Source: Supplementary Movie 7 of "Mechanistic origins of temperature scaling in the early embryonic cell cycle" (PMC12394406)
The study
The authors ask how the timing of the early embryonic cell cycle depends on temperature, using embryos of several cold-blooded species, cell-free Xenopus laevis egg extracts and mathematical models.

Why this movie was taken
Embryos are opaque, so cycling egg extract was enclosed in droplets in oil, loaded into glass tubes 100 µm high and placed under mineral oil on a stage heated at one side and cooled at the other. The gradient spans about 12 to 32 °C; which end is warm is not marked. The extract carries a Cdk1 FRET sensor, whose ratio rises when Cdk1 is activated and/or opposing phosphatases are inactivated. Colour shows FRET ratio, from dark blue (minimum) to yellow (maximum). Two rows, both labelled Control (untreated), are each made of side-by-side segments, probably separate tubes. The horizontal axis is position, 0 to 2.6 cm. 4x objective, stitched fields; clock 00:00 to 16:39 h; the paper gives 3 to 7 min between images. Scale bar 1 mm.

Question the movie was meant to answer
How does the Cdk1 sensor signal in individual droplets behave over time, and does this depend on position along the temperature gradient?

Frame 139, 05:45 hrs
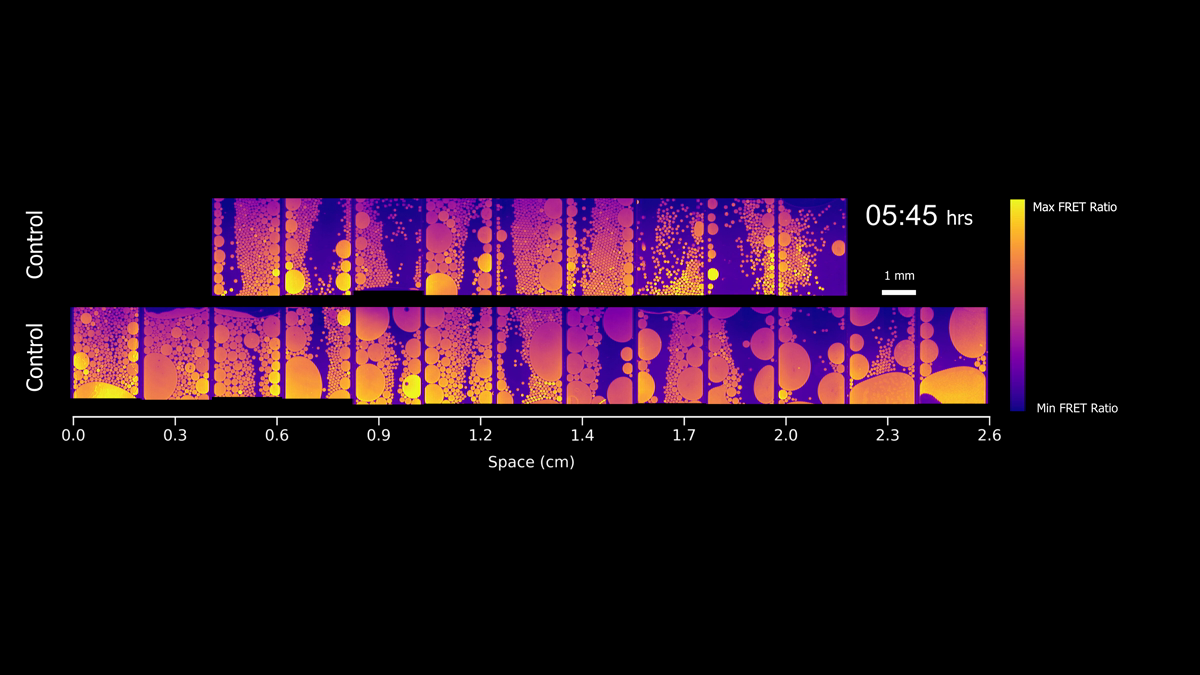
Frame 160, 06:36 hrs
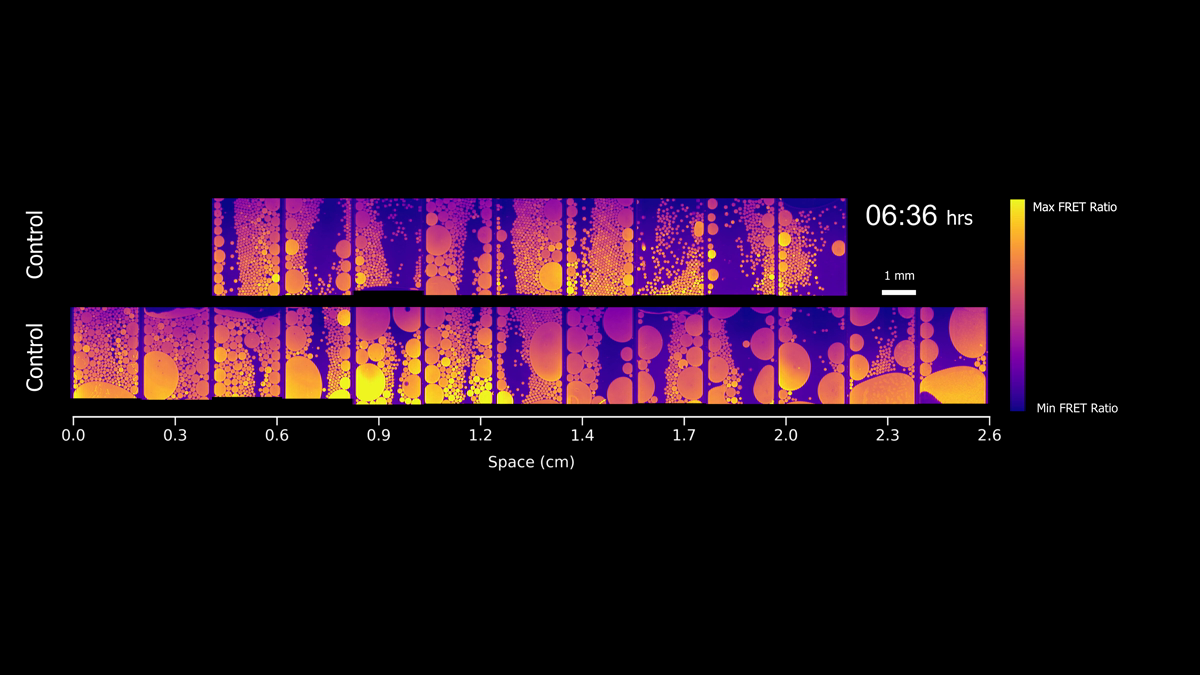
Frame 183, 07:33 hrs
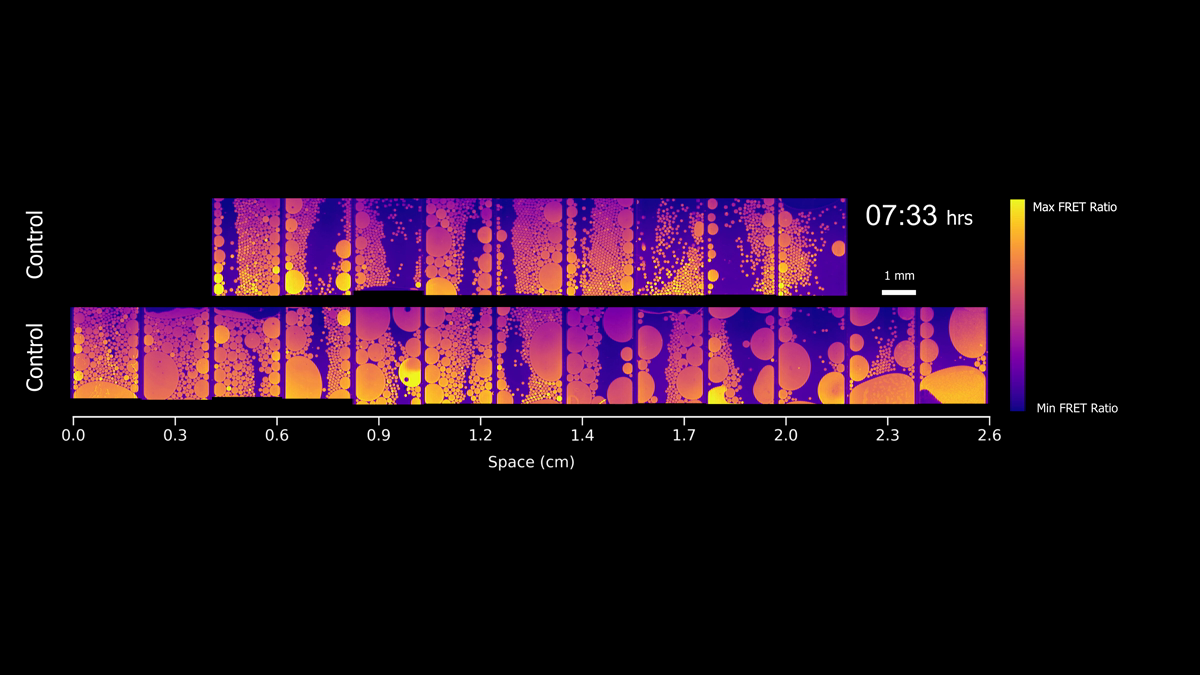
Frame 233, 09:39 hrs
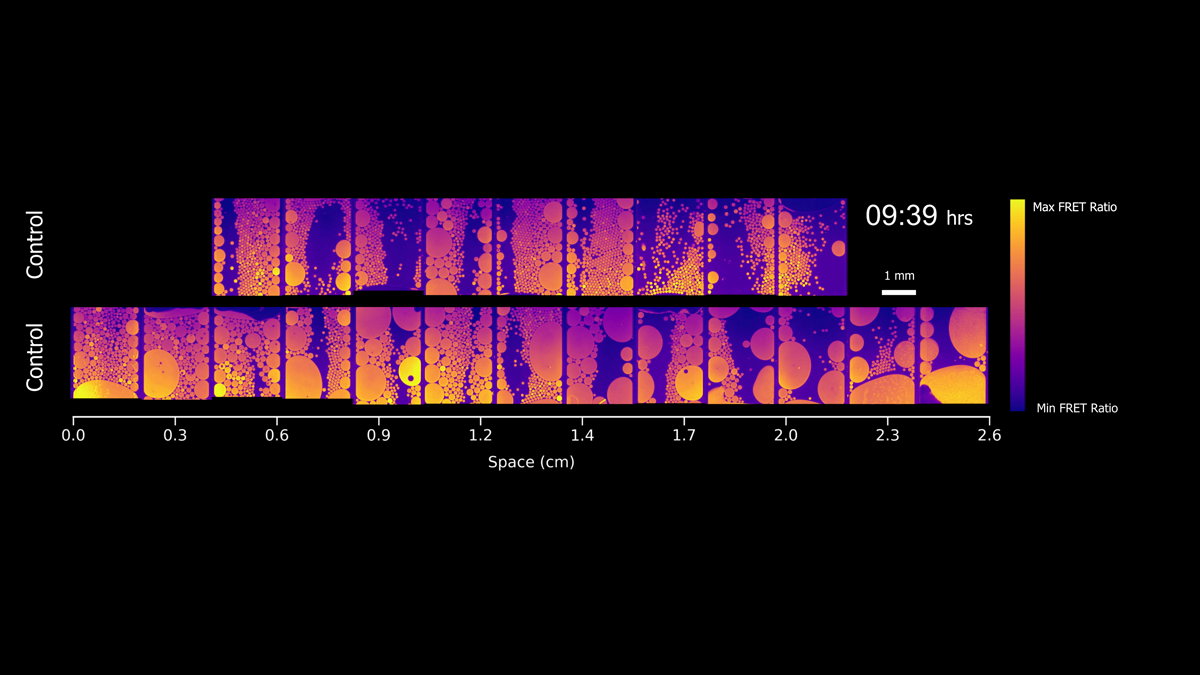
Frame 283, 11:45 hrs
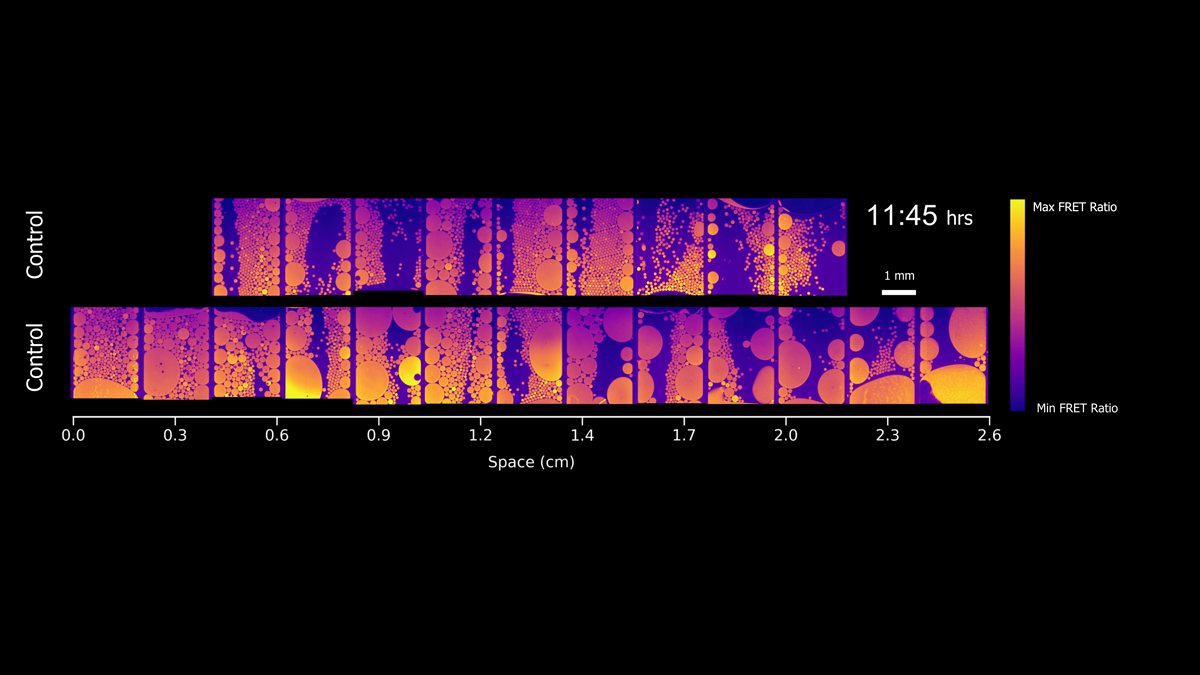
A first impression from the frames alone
One large cytoplasm switches from near-synchronous firing to an internal Cdk1 front, and keeps a nearly constant period while other droplets slow about twofold. Seen: early rounds light the whole droplet almost at once. From about 05:00 activation starts in the scale-facing half and crosses as a front (half-lit at 08:33, 11:45 and 13:18; far half still lit at 15:12). My notes put the front at about 85 µm/min, settling to 55-65, and later opening from the same interior spot. Intervals stay near 94-100 min from about 05:30 to 13:11, then about 107. Over the same hours the central droplets go from about 90 to 150-190 min, and the similarly large 0.65 cm droplet goes from about 88 to about 170. Known: mitotic trigger waves run at about 60 µm/min. Inference: a local pacemaker recruits the rest of the cytoplasm, so the droplet's period is that of its fastest spot and is buffered against average slowing. Large size alone does not explain it, because the 0.65 cm droplet slows. Temperature at 1.35 cm could also deplete the extract less, so the pacemaker explanation is not secure.

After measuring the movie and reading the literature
A nucleus-like speck marks droplets that keep cycling
In 4 frog-egg-extract droplets (of 93 scored) a bright spot appears late, grows between divisions and vanishes at each one; from that round 3 of the 4 speed up and the fourth stops slowing, while most neighbours keep slowing about twofold, but whether the spot is a nucleus, and whether it causes this, is untested.

Untested first: the movie has no DNA, envelope or bright-field channel, so the identity of the speck described below, and whether it causes anything, cannot be settled here.

Extract droplets are isolated cytoplasms, each with its own Cdk1 clock. Around 1.3 cm they age: median intervals lengthen from 76 to 169 min over 16 h. The first reader singled out one ~1.3 mm droplet that does not, and that is correct: 78, 84, 90, 99, 99, 99, 93, 96, 108 min. Its first three rounds are nearly synchronous (spread 2-3 min); a front then builds over rounds 4-6 and holds at 20-23 min. "Switch" is too strong: it starts from an edge and only later settles on an interior point.

The reader's refutation test does not refute. Small droplets in the same tube slow to a median of 144 min (21 tracks), so temperature alone fails. A front alone also fails: the 0.65 and 0.84 cm droplets have fronts yet reach ~159 and 193 min. Of 12 centre droplets over 0.7 mm, 9 slow to 129 min or more.

What the reader did not name is a bright speck at the front's origin, first visible at ~7.7 h. It grows through interphase, vanishes at each Cdk1 peak and returns stronger (0.04 to 0.31). Three other droplets in three other tubes do the same. In 3 of the 4 the interval falls in the cycle the speck appears (105 to 87, 111-114 to 84, 138 to 111); the target only holds. The wave origin matches the speck in 2 of 4; in the others it is unresolved or does not settle. The four have the largest negative period residuals of 93.

Evidence against a tight link: ten of 13 droplets with interval drops are not these, and at least four look plausible without a speck; one fast droplet has none; 3 of 12 small tracks in one tube are also fast; the automated score caught only 2 of the 4 and showed nothing at lower cut-offs; the target's front precedes its speck; and all four lengthen again at the end.

Afanzar et al. reported nuclear pacemakers, and occasional late nuclei from egg DNA without sperm, so a nuclear pacemaker is likely and known. What may be new is the coincidence with halted or reversed slowing in 4 droplets. Fig. 4, the text and Methods do not show it; supplementary figures S7-S9 and S13 were not viewed as images. Test: Hoechst plus GFP-NLS, or DNA-depleted extract.

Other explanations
(a) Local temperature as sole cause: not supported; small and medium droplets at the same position slow to ~144 min. ~5%.
(b) Large volume or better energy supply: not supported as sole cause; 9 of 12 centre droplets over 0.7 mm slow to 129 min or more, r=0.20 between late period and diameter in 64. But 3 of the 4 steady droplets are large, so size may matter, for instance by raising the chance of containing DNA. ~15%.
(c) A front by itself buffers the period: not supported; 2 of 2 droplets checked with clear fronts and no cycle-locked speck (0.65 and 0.84 cm) reach ~159 and 193 min.
(d) Speck is a consequence, not a cause: nuclei may become visible only in cytoplasm that is ageing well. Not excluded by anything here; timing in 3 of 4 argues mildly against. ~25%.
(e) Phase wave from a static gradient: disfavoured in rounds 6-10 (spread constant near 20-23 min), may describe rounds 1-5. ~15%.
(f) Aggregate or dust: disfavoured because contrast resets each mitosis in 4 of 4. ~10%.
(g) Coalescence: the target merges only in the first ~2 h; not systematically checked in 58 and 2, and 84's lower neighbours merge between frames 250 and 300.
(h) Duplicate frames, stitching, colour compression: duplicates removed; these would not make a local cycle-locked spot. Amplitudes are relative.

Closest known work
Nearest: PMC7755385 (opened), Afanzar et al. 2020. Same: nuclei pace mitotic trigger waves in cycling frog extract (~20% faster); near-simultaneous early mitosis gives way to edge, then nuclear sources; 67 +/- 17 µm/min without sperm; occasional later nuclei without sperm, attributed to egg DNA. Left as possibly new: isolated droplets with speck-free neighbours, and late spontaneous specks coinciding with a stop or reversal of slowing; the passages read do not report this.
PMC7314552 (opened), Nolet et al. 2020: nuclei set origins, few nuclei drive ~60 µm/min waves, fastest pacemaker entrains the rest. Differs: added sperm nuclei in tubes; period still rises over time with nuclei present, which cuts against a general buffering effect.
PMC5922972 (opened), Guan et al. 2018: same droplet system; nuclei from added sperm; size and energy affect the period. No pacemaker comparison in passages read.
PMC11237086 (not opened, abstract only): robust trigger-wave speed.

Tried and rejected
Pixelwise period maps: unreliable where small droplets drift. Static bright-spot score: no difference between droplets with and without interval drops (0.0091 vs 0.0091); dust, bubbles and merged edges score high. First phase-modulation score: dominated by bubbles and edges. Stricter score: 5 hits in 93, p=0.003, and 4 at >0.03, p=0.0002, but p=0.14 at 0.02 and 0.87 at 0.015; hits 51 and 63 are false on viewing and 58 and 76 suggested the hypothesis, so this is not independent proof. Searches returned nothing closer in the open collection.

